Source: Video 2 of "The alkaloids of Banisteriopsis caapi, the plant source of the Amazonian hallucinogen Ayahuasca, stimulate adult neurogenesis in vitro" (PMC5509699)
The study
The authors isolate neural stem cells from two regions of the adult mouse brain (C57BL/6, 3 months old), the subventricular zone and the subgranular zone of the hippocampus, grow them as free-floating neurospheres, and test what four β-carbolines (harmol, harmine, harmaline, tetrahydroharmine) do to them.

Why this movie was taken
It belongs to the cell migration assay, with one movie for untreated (basal) culture and one per compound. This is the harmol condition (1 µM in the study). Single neurospheres were picked, plated on 8-well µ-slides and kept at 37 °C and 5% CO2 under differentiation conditions. The dark round body in the first frame is the neurosphere. Single panel, phase contrast, 4× objective, no fluorescent marker. The methods give one image every 60 min and monitoring for 48–72 h; the file has 30 frames and no printed clock, so the exact span is unsure. No scale bar. The brain region of origin is not stated for this movie.

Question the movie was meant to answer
In the presence of harmol, do cells move relative to the edge of the plated neurosphere over time, and if so how far?

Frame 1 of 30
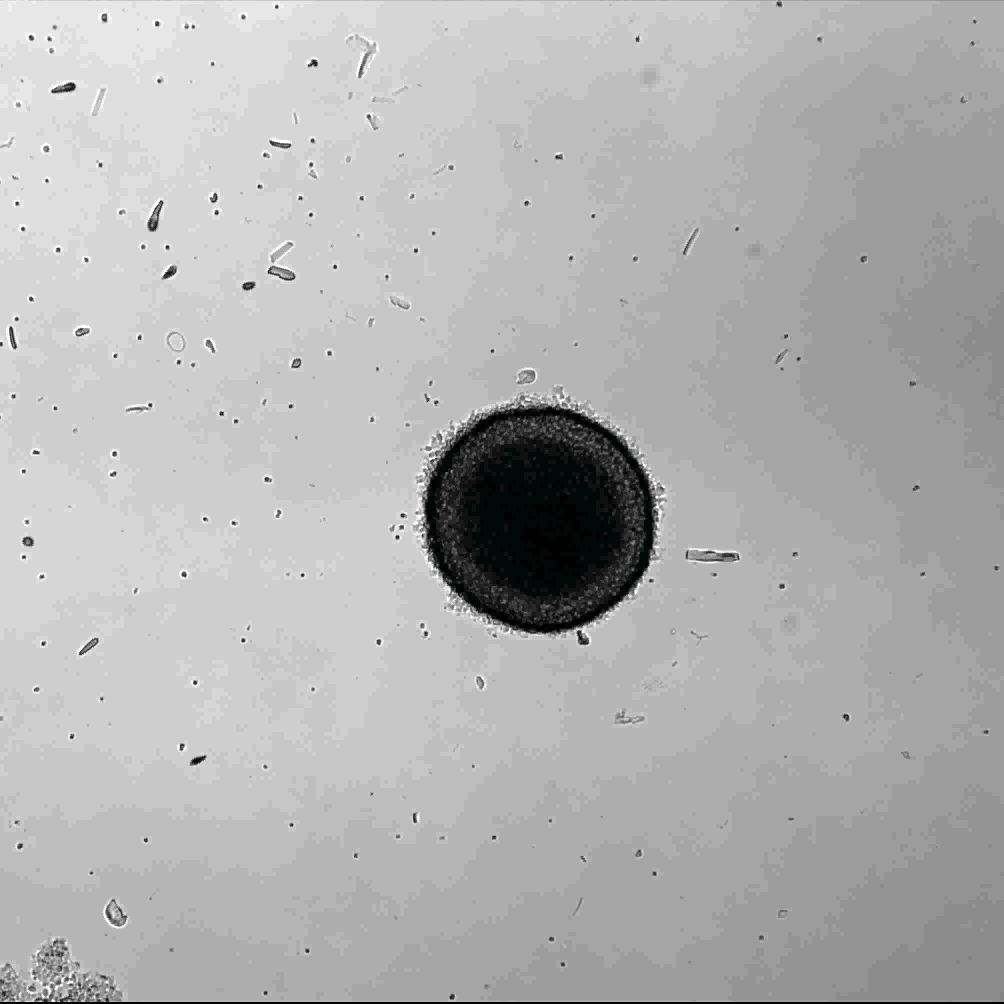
A neurosphere is a clonal or aggregated ball of neural stem cells, progenitors and some already differentiating cells, held together by cadherin adhesions and the matrix they secrete. Proliferation in suspension is normally sustained by EGF and FGF2. When such a sphere settles on an adhesive surface under differentiation conditions, cells at its rim typically engage the substrate through integrins, extend processes and crawl outward; in human neurospheres on laminin, radial-glia-like cells migrate out radially and serve as a scaffold for young neurons [PMC8915868]. The experiment asks whether that exit happens in harmol, and how far the cells get. β-carbolines are known to inhibit MAO-A, and harmine also inhibits the kinase DYRK1A [PMC5144684], but this movie cannot identify a target.

At this point the sphere is still compact, but it has probably begun to attach. Its outline is smooth and nearly circular, and its centre is opaque because many cell layers block the light; opacity alone does not show that the core is dying. Small rounded cells fringe the rim, most thickly along its upper and left sides, in a band only about a tenth of the sphere's radius wide. They may be the first cells to touch down, or loosely attached surface cells; the untreated sphere has almost no such fringe in its own first frame, so the two spheres may not start at the same stage of attachment. No elongated cells or long radial processes reach the bare substrate yet. The outer edge of this fringe is the baseline for measuring migration. A separate cell cluster lies at the field's corner, far from the sphere.

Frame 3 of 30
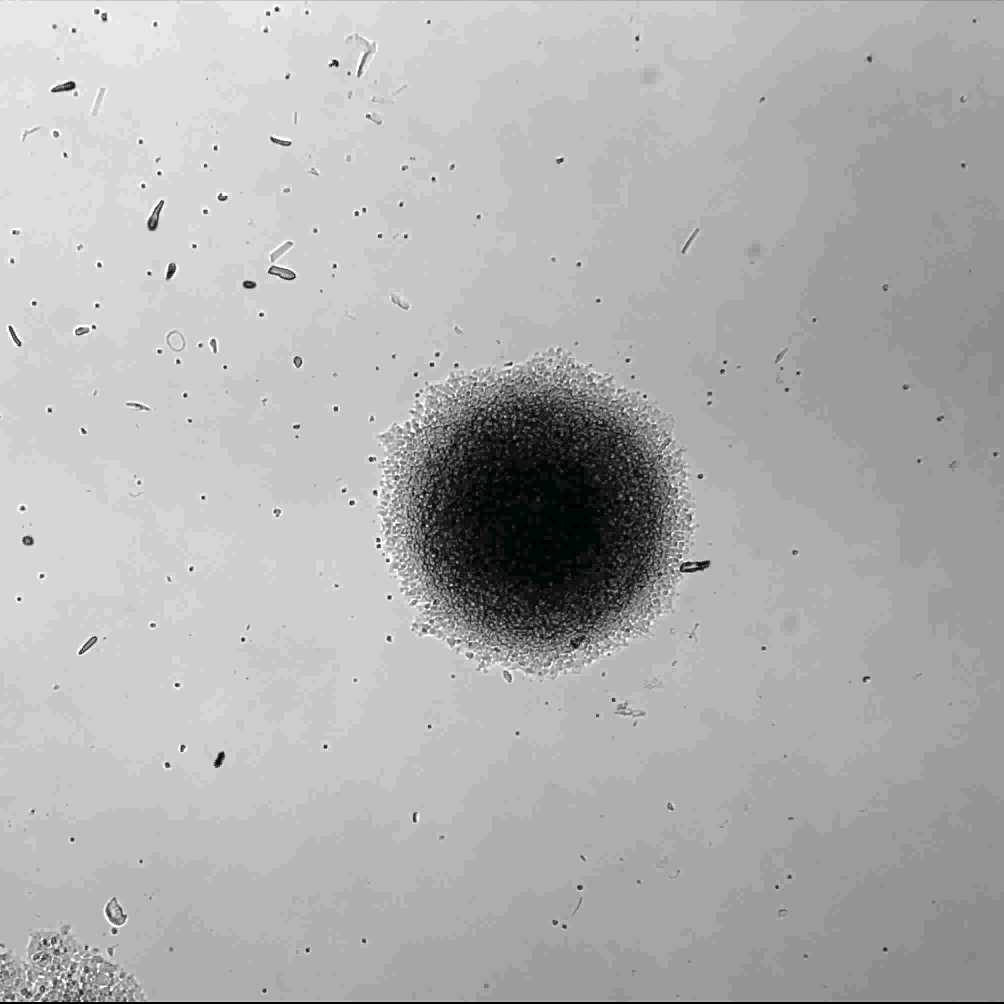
The neurosphere has attached and is spreading over the substrate like a wetting droplet, with its cells still travelling as a cohesive mass. The fringe widens into a nearly continuous collar on all sides and, fringe included, the radius grows by about a third, in two broadly similar steps. The sharp dark border, probably light refracted at the sphere's steep side, breaks up and then disappears, which suggests the ball is flattening. Integrin adhesion and actin-driven crawling at the rim are probably beginning to outpull the cadherin contacts that kept it round, though passive sagging may contribute. A rod beside the right rim lies still until the cells reach it, then turns and tilts, so the rim is probably already gripping and pulling. Over two frames, division could add little of this area; mostly, existing cells are being redistributed.

The leading cells still look short and rounded, with no clear long processes or detached migrants, so the fringe is the first spreading front. The corner cluster spreads a little too. The untreated sphere also spreads over the same frames, by only about a sixth, but it starts without a fringe, so one sphere of each cannot credit the difference to harmol.

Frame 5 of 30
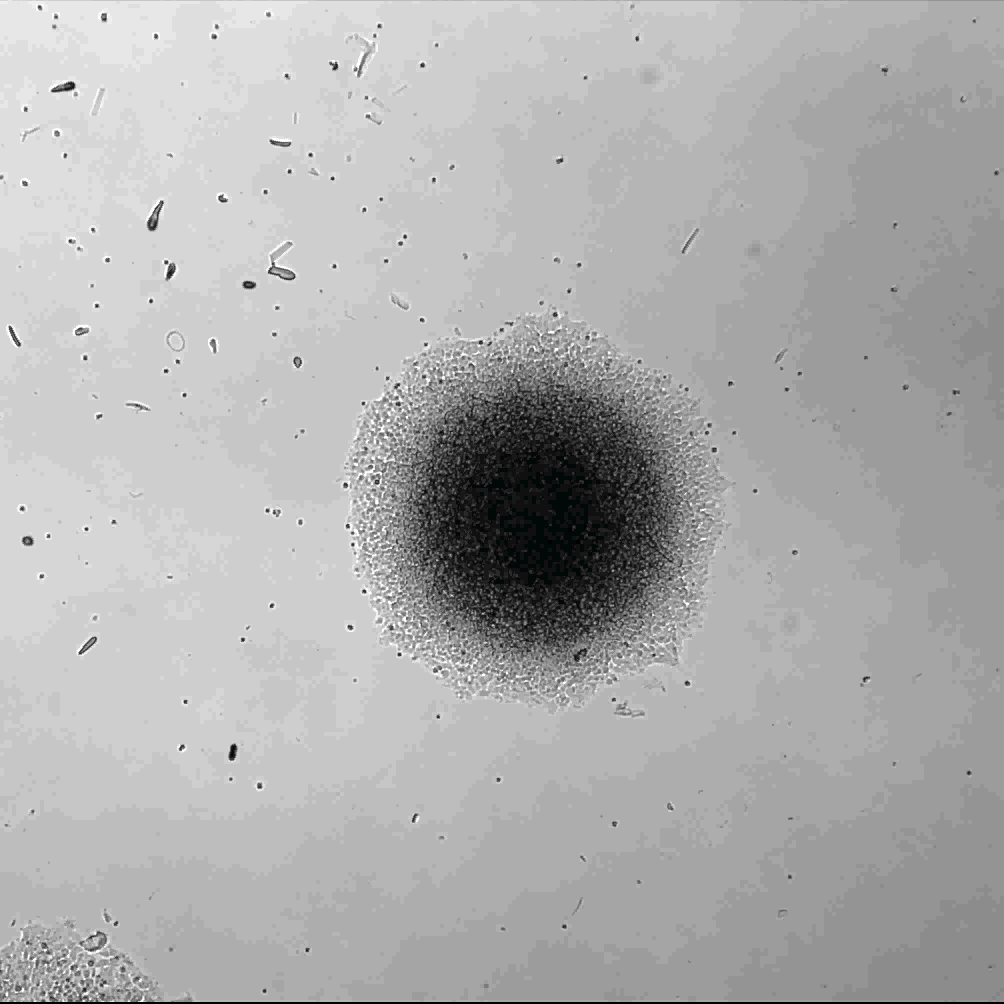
The neurosphere keeps emptying outward into a thin sheet, its rim cells probably crawling on integrin adhesions while cells behind move down to fill the space. The outer radius grows by about another fifth in two similar steps, and the collar roughly doubles in width while the opaque core does not expand. Individual cells now show clearly across the collar, so it must be only one or a few layers deep, and the core's blurred border fits a gradual thinning from mound to sheet.

A dark particle on the lower flank shifts outward less than half as far as the nearby edge. If it rides on the cells, the sheet is stretching, with the front moving faster than the tissue behind. The upper lobe still leads and a small point forms at the lower right edge; such local differences favour active crawling over sagging alone. The cells remain cohesive, without clear detached migrants or long processes. The corner cluster also flattens and spreads.

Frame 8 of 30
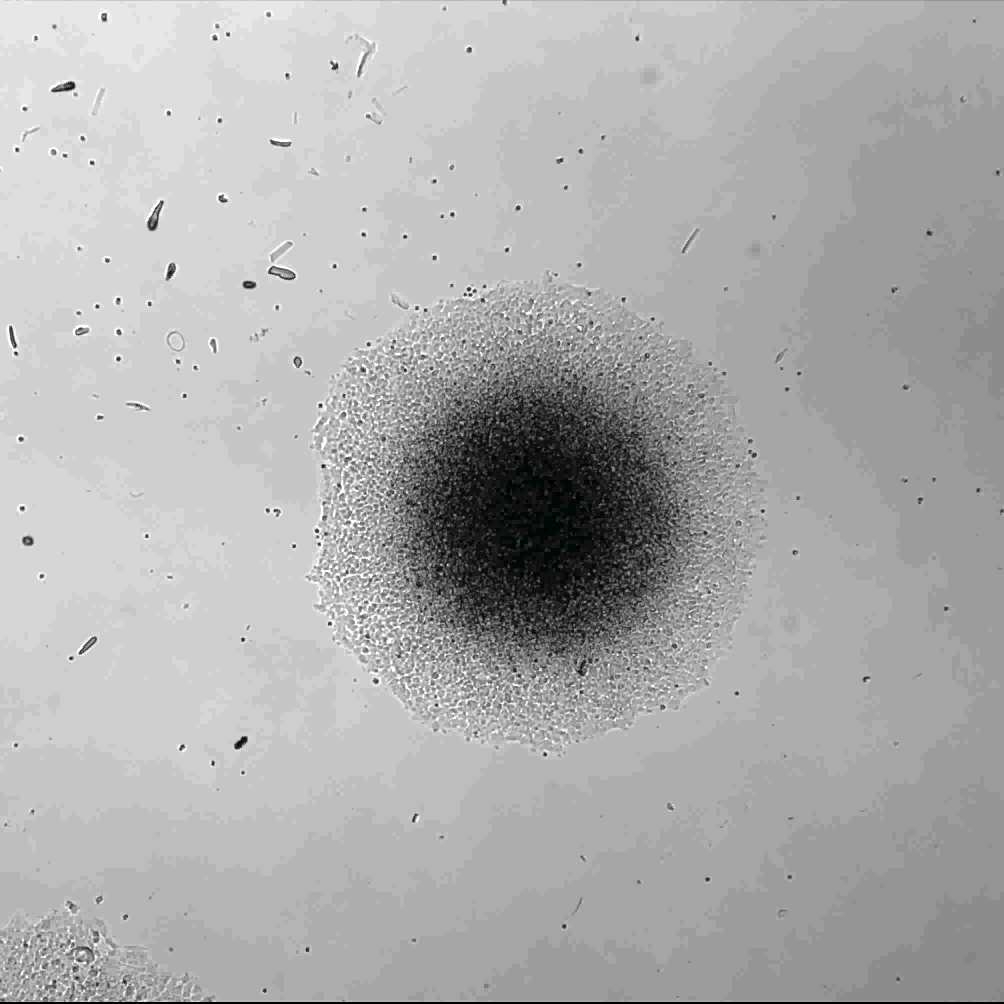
The neurosphere keeps feeding cells into a coherent sheet, whose radius grows by about another fifth, now over three frames rather than two. The front therefore advances slightly more slowly per frame, though it is far from stalling. The mound is supplying this sheet: its opaque centre pales and shrinks slightly while the graded zone around it broadens. The dark particle on the lower flank again moves outward much less than the nearby edge, roughly a third as far, which fits a sheet that stretches toward its rim.

The upper lobe's lead and the lower-right point have largely been absorbed into a rounder outline. Trailing cells have caught up, perhaps because cell–cell adhesion and tension along the rim restrain leaders, so those irregularities were temporary and weaker evidence for active crawling than I suggested. Cells on the upper and right sides now look flatter and lower in contrast, probably with more substrate contact. Only short points project from the rim, and no clear detached migrants appear. The corner cluster also spreads.

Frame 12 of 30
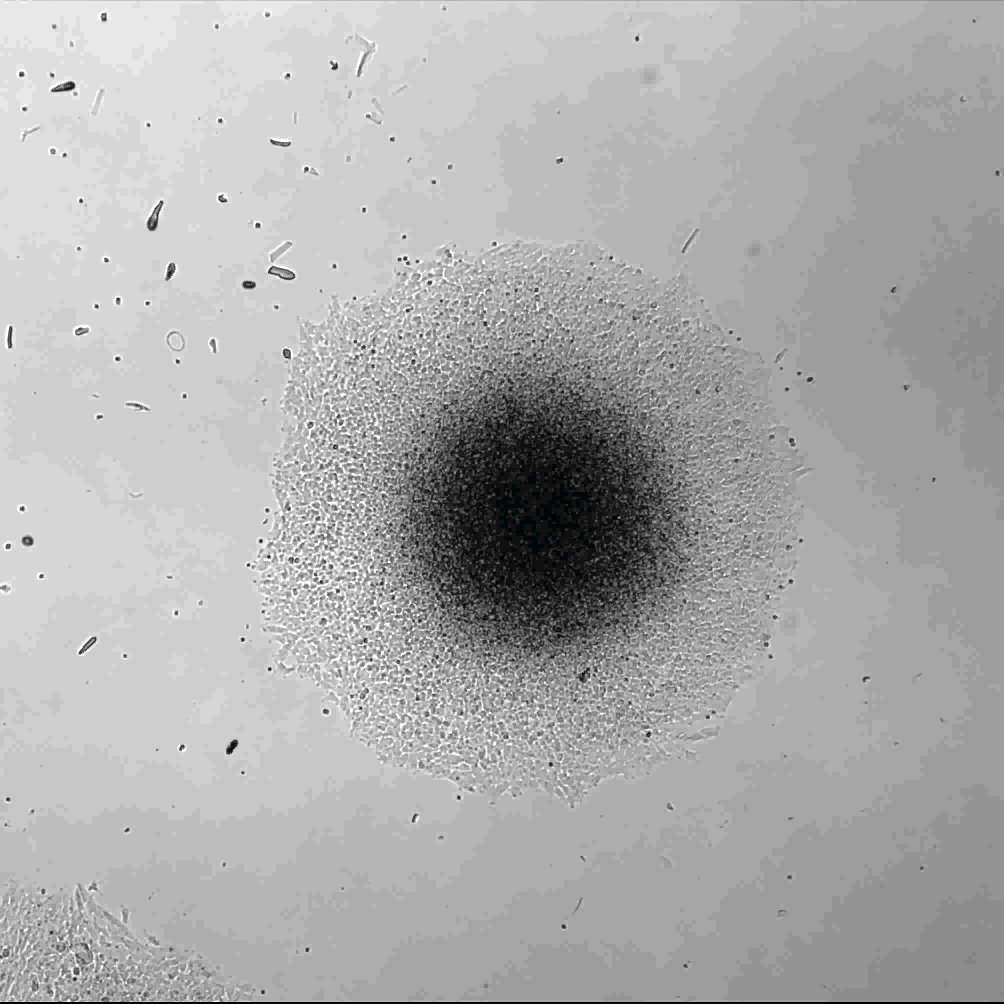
The neurosphere's sheet keeps advancing as one body, its radius growing by about another fifth over four frames. The front moves nearly as far per frame as before, only slightly slower. Passive sagging would be expected to fade as the mound flattens, so this sustained pace favours active crawling by the cells in the sheet.

The sheet's area rises by over 40% while the dark core barely narrows. Sheet cells are therefore probably flattening, while the mound may be losing height that phase contrast cannot measure; division may add a little. The particle on the lower flank moves outward only about a fifth as far as the nearby edge, so outward movement remains concentrated toward the rim.

Rim cells are changing shape: pointed projections now break the outline, and some cells at the lower right look elongated. The corner cluster shows similar spindle-like cells at its edge. They may be polarizing to migrate or starting to differentiate, but shape cannot identify glia or neurons. Clear detached migrants are still absent.

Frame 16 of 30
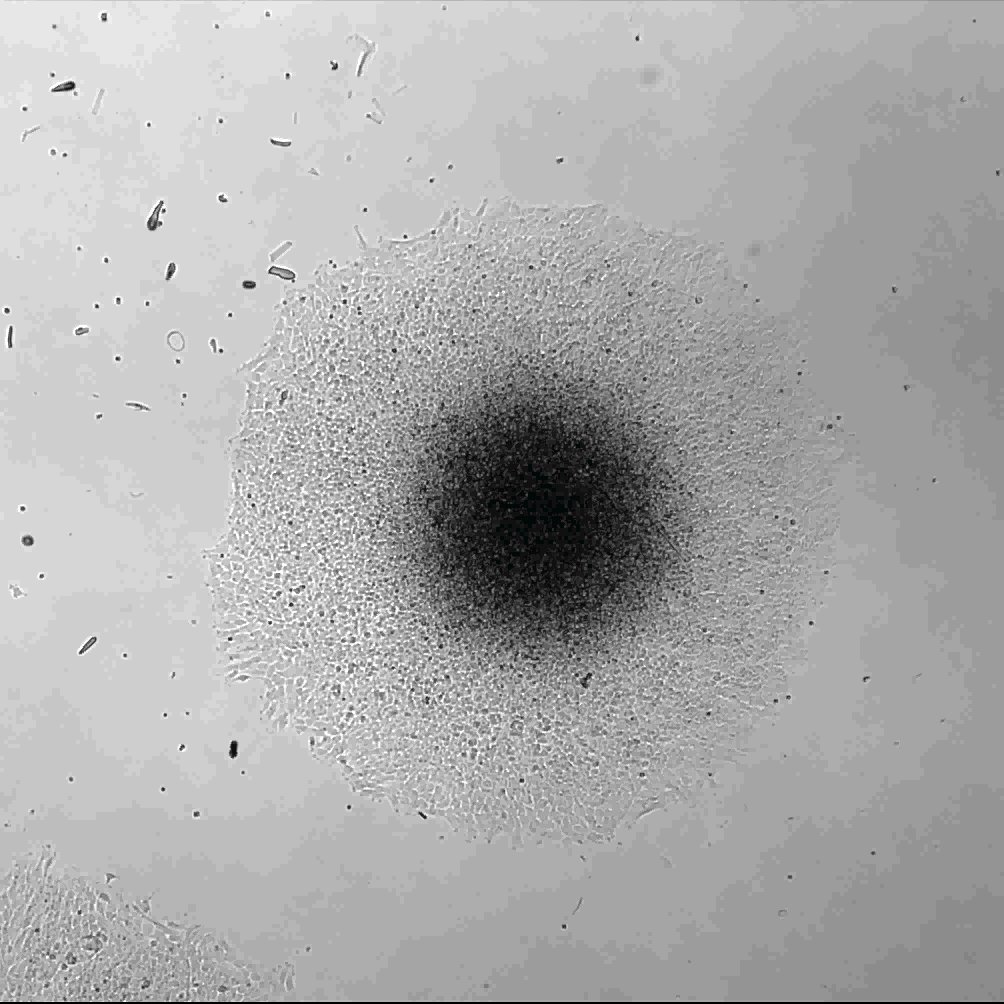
The sheet keeps expanding at a nearly constant front speed: its radius grows by about a sixth, but the distance gained per frame roughly matches the previous interval. Area rises by about a third while the opaque core only narrows slightly, so crawling and cell flattening probably drive most of this growth, with the mound still supplying cells.

The rim cells are becoming more polarized. Elongated cells lie side by side, pointing outward, at the lower left, and thin spikes project from the upper rim. These probably extend actin-rich protrusions into free space while cadherin contacts hold their rear to the sheet; early glial differentiation is also possible. I see no clearly detached cell, so migration remains collective.

A particle overrun by the upper-left rim first shifts inward, then outward much more slowly than the front. Particles can evidently slip or be carried rearward over cells, making my earlier evidence for stretching less secure. The corner colony spreads similarly, so this behaviour is not unique to one sphere.

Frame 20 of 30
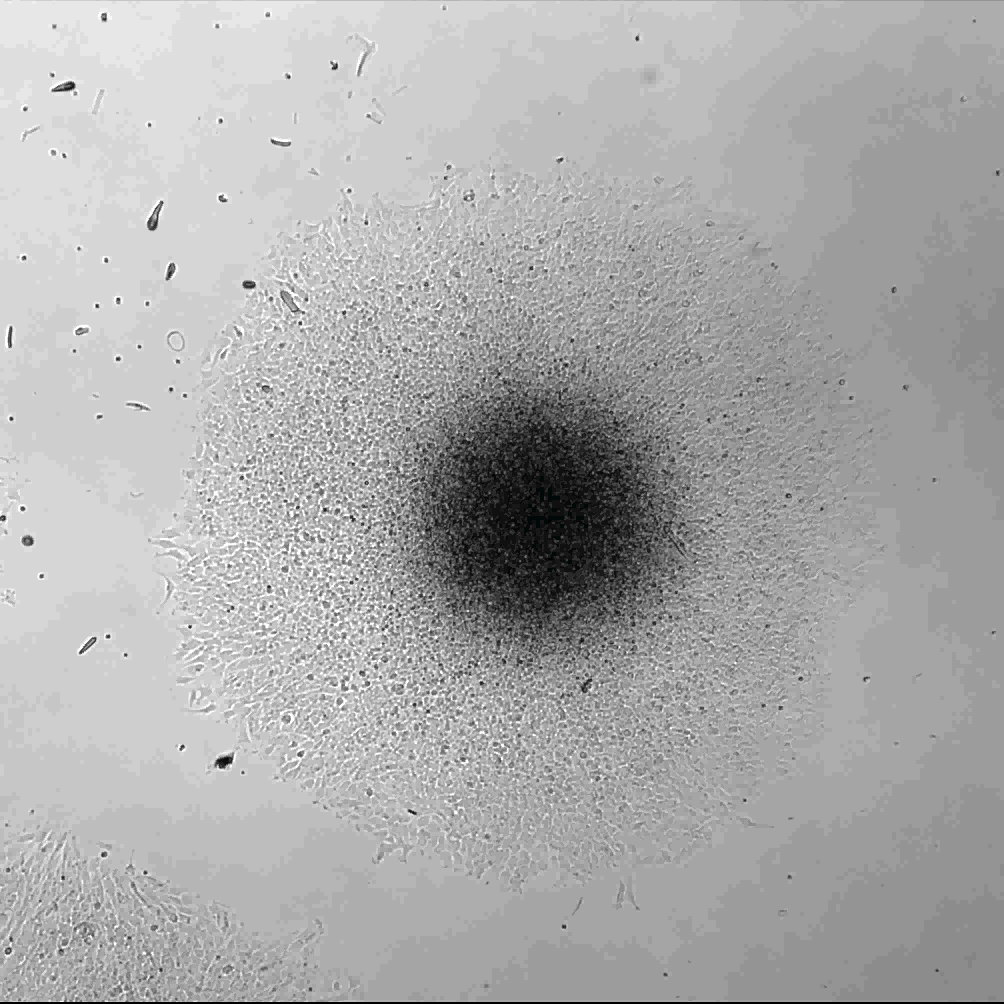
The sheet is still advancing collectively, and a few rim cells now appear to be leaving it. A pair of slender cells lies just beyond the lower edge, and a curved, tapered cell stands off the left rim. They probably have weakened their cadherin contacts while pulling on integrin adhesions, although thin links to the sheet could be missed at this magnification. They are the first convincing candidates for individual migrants.

The radius grows by about an eighth and the area by roughly a quarter. The front gains nearly the same distance per frame as before, perhaps slightly less. Loosely packed, outward-pointing cells now form a deeper band at the lower left, and the corner colony shows similar aligned streams, suggesting that polarity extends behind the leaders.

The cells also exert force: a rod overrun at the upper left rotates and shifts inward, consistent with rearward traction, while a dark particle at the lower-left rim turns and is displaced outward. The core pales and narrows only slightly, so it probably still holds a reserve of cells.

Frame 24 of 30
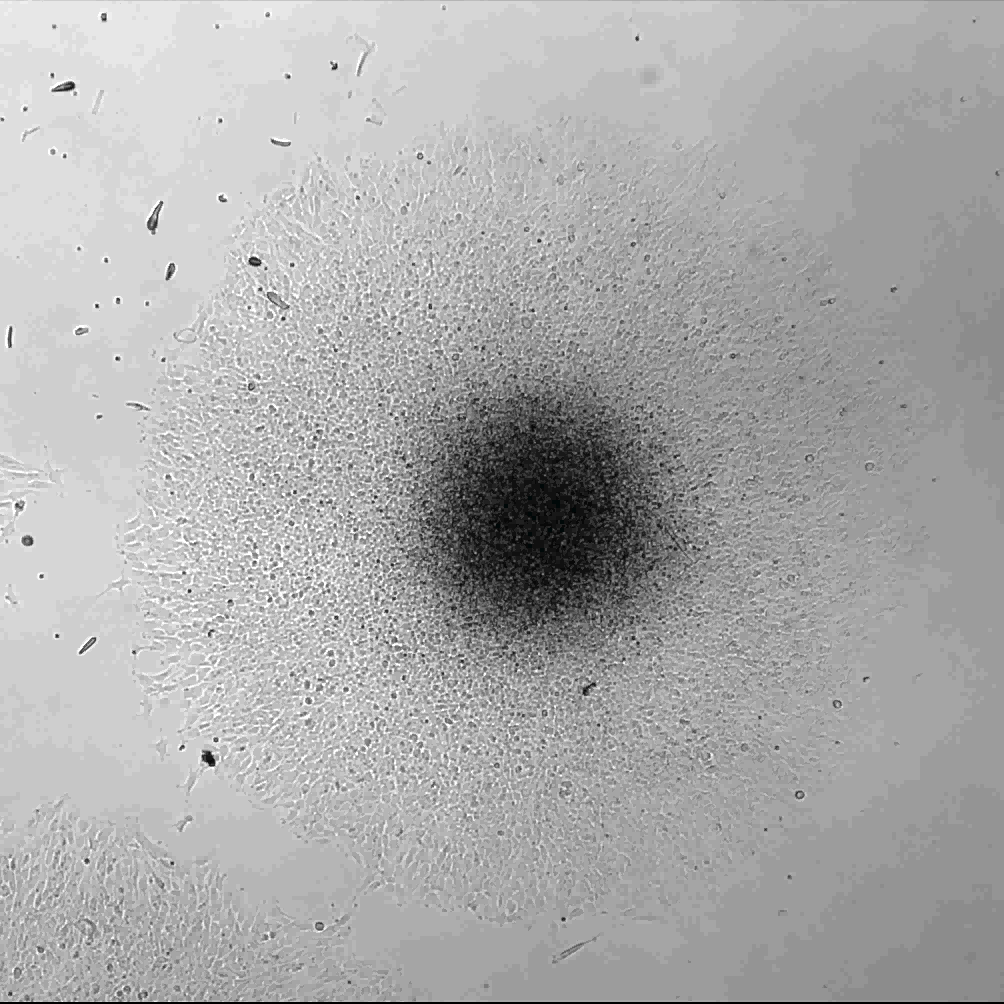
The sheet is still spreading mainly as a collective, while a few cells separate further from it. Its radius grows by about a tenth and its area by just over a fifth, and the front speed is nearly unchanged. The core only pales and narrows slightly, and the particle on the lower flank barely moves, so advance remains concentrated toward the rim.

A slender cell or closely apposed pair below the lower edge, probably from the pair noted earlier, moves outward and sideways faster than the front and now sits clear of it. This strengthens the case for individual migration. A branched cell stands just off the left rim, and slender cells sit beyond the lower-left rim. Such shapes fit early glial differentiation but do not establish it.

The dark particle at the lower-left rim jerks outward, back and outward again, suggesting intermittent pulling by nearby cells. The corner colony's slender cells nearly meet the sheet, and others enter from the left field edge. Future cells in these gaps cannot safely be assigned to this neurosphere.

